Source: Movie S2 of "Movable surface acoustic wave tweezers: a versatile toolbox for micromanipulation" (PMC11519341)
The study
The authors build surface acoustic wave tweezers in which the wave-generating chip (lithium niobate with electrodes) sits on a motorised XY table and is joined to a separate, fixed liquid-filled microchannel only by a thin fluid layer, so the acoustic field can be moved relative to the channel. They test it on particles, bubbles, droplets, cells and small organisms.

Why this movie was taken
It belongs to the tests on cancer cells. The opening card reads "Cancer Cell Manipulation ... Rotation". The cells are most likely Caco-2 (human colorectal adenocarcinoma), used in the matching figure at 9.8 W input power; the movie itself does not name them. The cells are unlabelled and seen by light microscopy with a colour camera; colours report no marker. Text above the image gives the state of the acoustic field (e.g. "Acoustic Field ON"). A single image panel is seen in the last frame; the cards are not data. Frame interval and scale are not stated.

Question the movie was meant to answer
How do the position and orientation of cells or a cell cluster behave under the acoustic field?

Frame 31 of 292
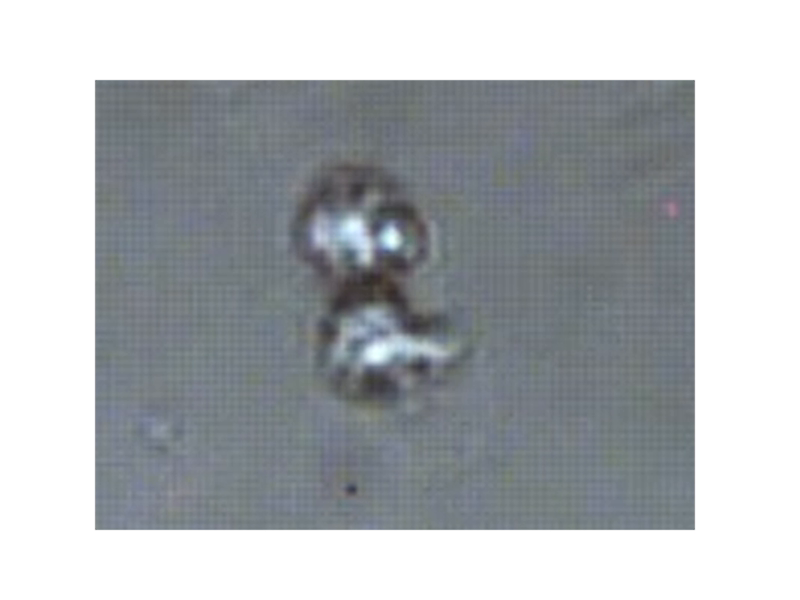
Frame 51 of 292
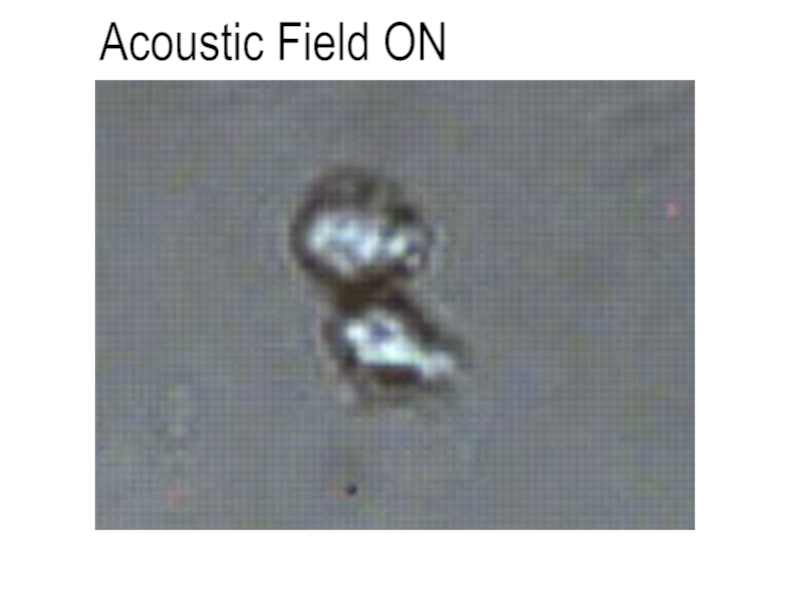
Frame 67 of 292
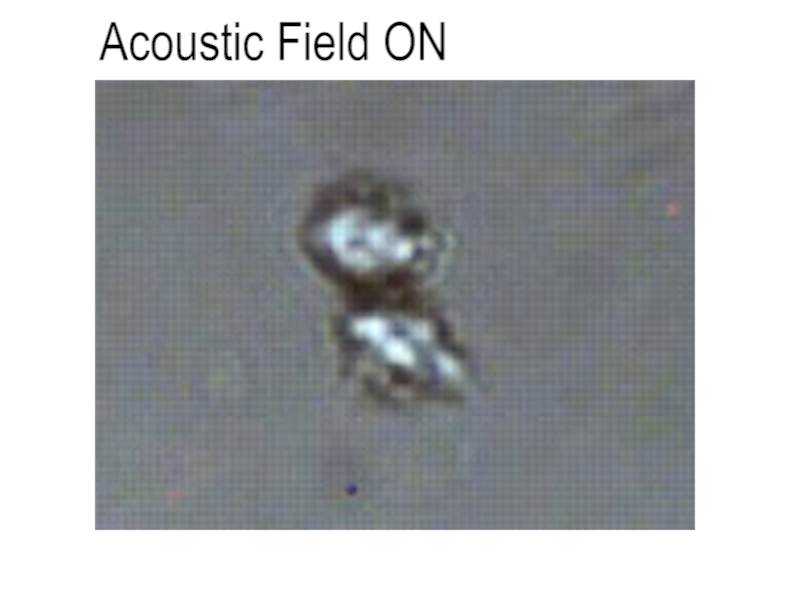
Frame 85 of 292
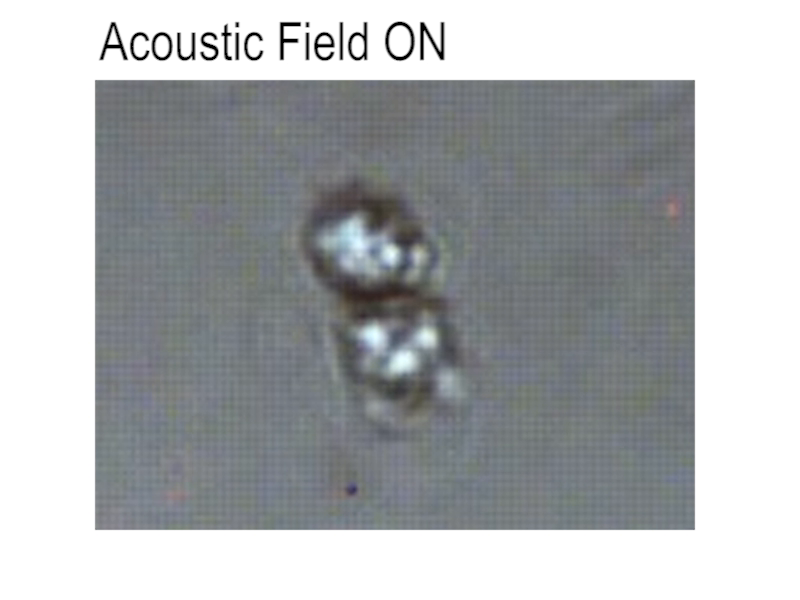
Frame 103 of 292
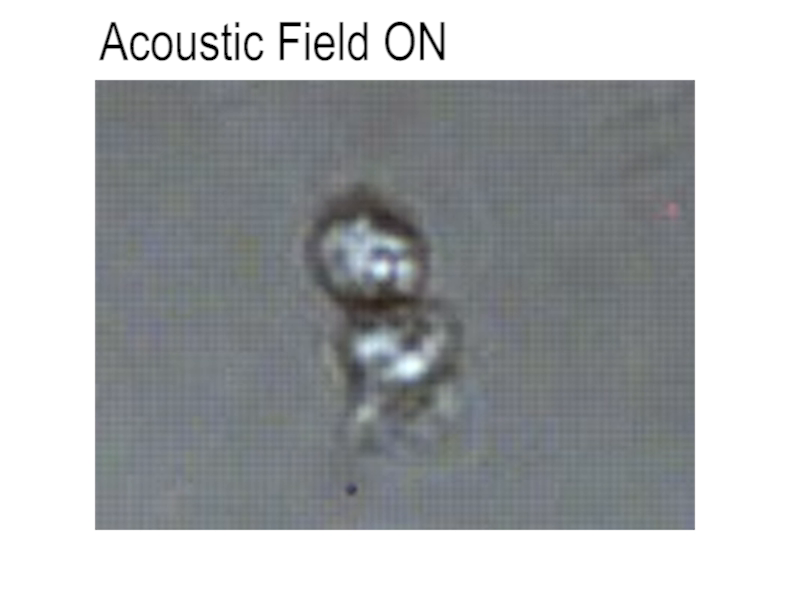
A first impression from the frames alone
The partner's clear side projections appear on one flank only, though a rigid roll should show a mirror image half a turn later. Seen: a clear side projection stands on one flank at 31-75, a side point on the same flank at about 141-191, and a projection there again at 233-291. No matching projection stands out from the opposite flank near 150-165, about half a turn after the start. The nearest candidate is a pale process angled toward the free end at about 92-141. Established: a rigid body rolling about an axis in the image plane gives mirror-image outlines half a turn apart. Inference: the axis may be well out of the image plane, the partner may carry several processes at different angles, or soft processes may bend or trail downstream. The last would mean the partner deforms within each roll, so its return to the starting view would not prove rigid rotation. This qualifies the simple long-axis roll in the notes.

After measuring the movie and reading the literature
Rolling cell pair may twist at its neck
In one filmed pair of stuck-together cancer cells rolled once by sound, the lower cell's side spike is seen clearly on only one flank, and near the end of the turn the lower cell appears slightly ahead of the upper one, so this pair does not look perfectly rigid.

Limits first: this is one pair, one turn, one movie. The decisive control, a rigid textured model pair put through the same view matching, was not run and cannot be run now. The outline measurement of a one-flank projection came out mixed.

The visual part holds in 131 unique, uncut images: the lower cell's narrow projection is on the right at 31-75 and 233-291, with a right point at 141-191, and no narrow left lobe is seen about half a turn away. Against it, outline prominence is equal on both flanks at 141-191 (11.5 and 12.0 px). Since the axis is tilted about 8-10 degrees in the image, the left outline also comes near the expected mirrored reach on the second pass. Out-of-plane tilt alone cannot remove a mirrored tip; defocus, a second process (clear at 199-228) and bending remain untested causes.

A rigid, rotating outline model fits well overall (IoU 0.90-0.91; static 0.78), which speaks for rigidity. It underpredicts the first-pass projection (by 12 px, or 3.8 px with a looser rule). The period is not fixed by it, and rocking fits outlines equally well, although the lower cell's views are not reversed in time (0.44 about frame 177).

The strongest evidence about rigidity needs no axis: both cells of a rigid pair must return together. Allowing shift and in-plane rotation, frame 267 resembles frame 31 in the lower cell (0.934) and not the upper (0.707). Frame 291 resembles frame 31 in the upper (0.955), while the lower has moved on to about frame 45-51 (0.949, 0.942; against 31 only 0.814), turned 16 rather than 8 degrees. I infer twist, slip or bend at the neck, with the lower cell at least 14 frames, about 20 degrees, ahead if speed is steady. Against this: the upper cell's matches sit at the first image of the record, its views at 251-275 match nothing above 0.79, and a cruder lag profile peaks at about 204 frames. The lower cell looks alike after the turn, so lasting deformation of it is not supported; passing deformation is neither shown nor excluded.

The source paper shows this pair in Fig. 4d as about 360 degrees and treats clusters as ellipsoids, with no rigidity check in the passages read. None of the four other movies opened gives a comparable pair, and no abstract found in seven searches describes such slip. The first reader's caution about rigidity is reasonable; the missing mirror image does not prove it.

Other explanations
1) One rigid body with one axis and steady yaw: about 25%. For: outlines fit at IoU 0.90-0.91 (period 190-270 frames) against 0.78 static with yaw; a synthetic rigid body scored 0.918 at its true period. Against: the head/partner mismatch, and first-pass right outline underpredicted by 12 px (tip 17.5) at keep 0.92, but only 3.8 px (tip 11.5) at keep 0.80; that model was not refitted at T 238, so the misfit may be overstated. 2) Out-of-plane axis tilt as sole cause of the missing mirror: about 5%; geometry keeps a side tip at mirrored lateral distance half a turn later for any tilt, and tilted fits gained 0.001-0.004 IoU at 190-270. 3) Rocking: about 10%. For: outline fit 0.924, above in-plane roll at about 0.90 at a 190-270 period (roll with a free, unrealistic period 0.926-0.932), and head views are reflection-symmetric about 177 (0.79). Against: partner reflection there 0.44. 4) Several processes: a second downward process is seen at 199-228; can explain the right point, not the absent left lobe. 5) Defocus of the thin process: plausible, blurred pale processes at 92-175, untested. 6) Head match at 291 by chance or texture change: possible because it lies at the record edge.

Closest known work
Nearest opened: PMC11519341 (source), which shows this very pair rolling about 360 deg (Fig. 4d); same event, but no check of rigidity. What is left as new: the head/partner phase mismatch in this one pair. Not opened, abstracts only: PMC4814581 (bubble-vortex rotation of cells and worms), PMC12471655 (acoustic-flow rotation of beads and cancer cells), PMC10665424 (single-cell electro-acoustic spinning), PMC5349612 (rotation of rolling cells on surfaces). No abstract seen reports slip within a rolled pair, but 7 open-access abstract searches cannot show absence.

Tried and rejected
Missing tests, none can be run now (call budget used): a rigid synthetic textured pair through the view-matching test; 3D fit that includes defocus; more pairs or turns; optical sectioning. Neck-based lengths were noisy. Visual hull with free axis: period not identifiable (free fits went to 296-548 frames and trivially gain), thin parts eroded; used as a rough bound only. The a check best fit (T 296) was evaluated at 238 without refit. Head landmark tracks jumped between front and back features and were not used for angles. The unrotated match 31->253 for the partner exaggerated the gap and was replaced by a check. The first attempt to read left/right extents included part of the head.

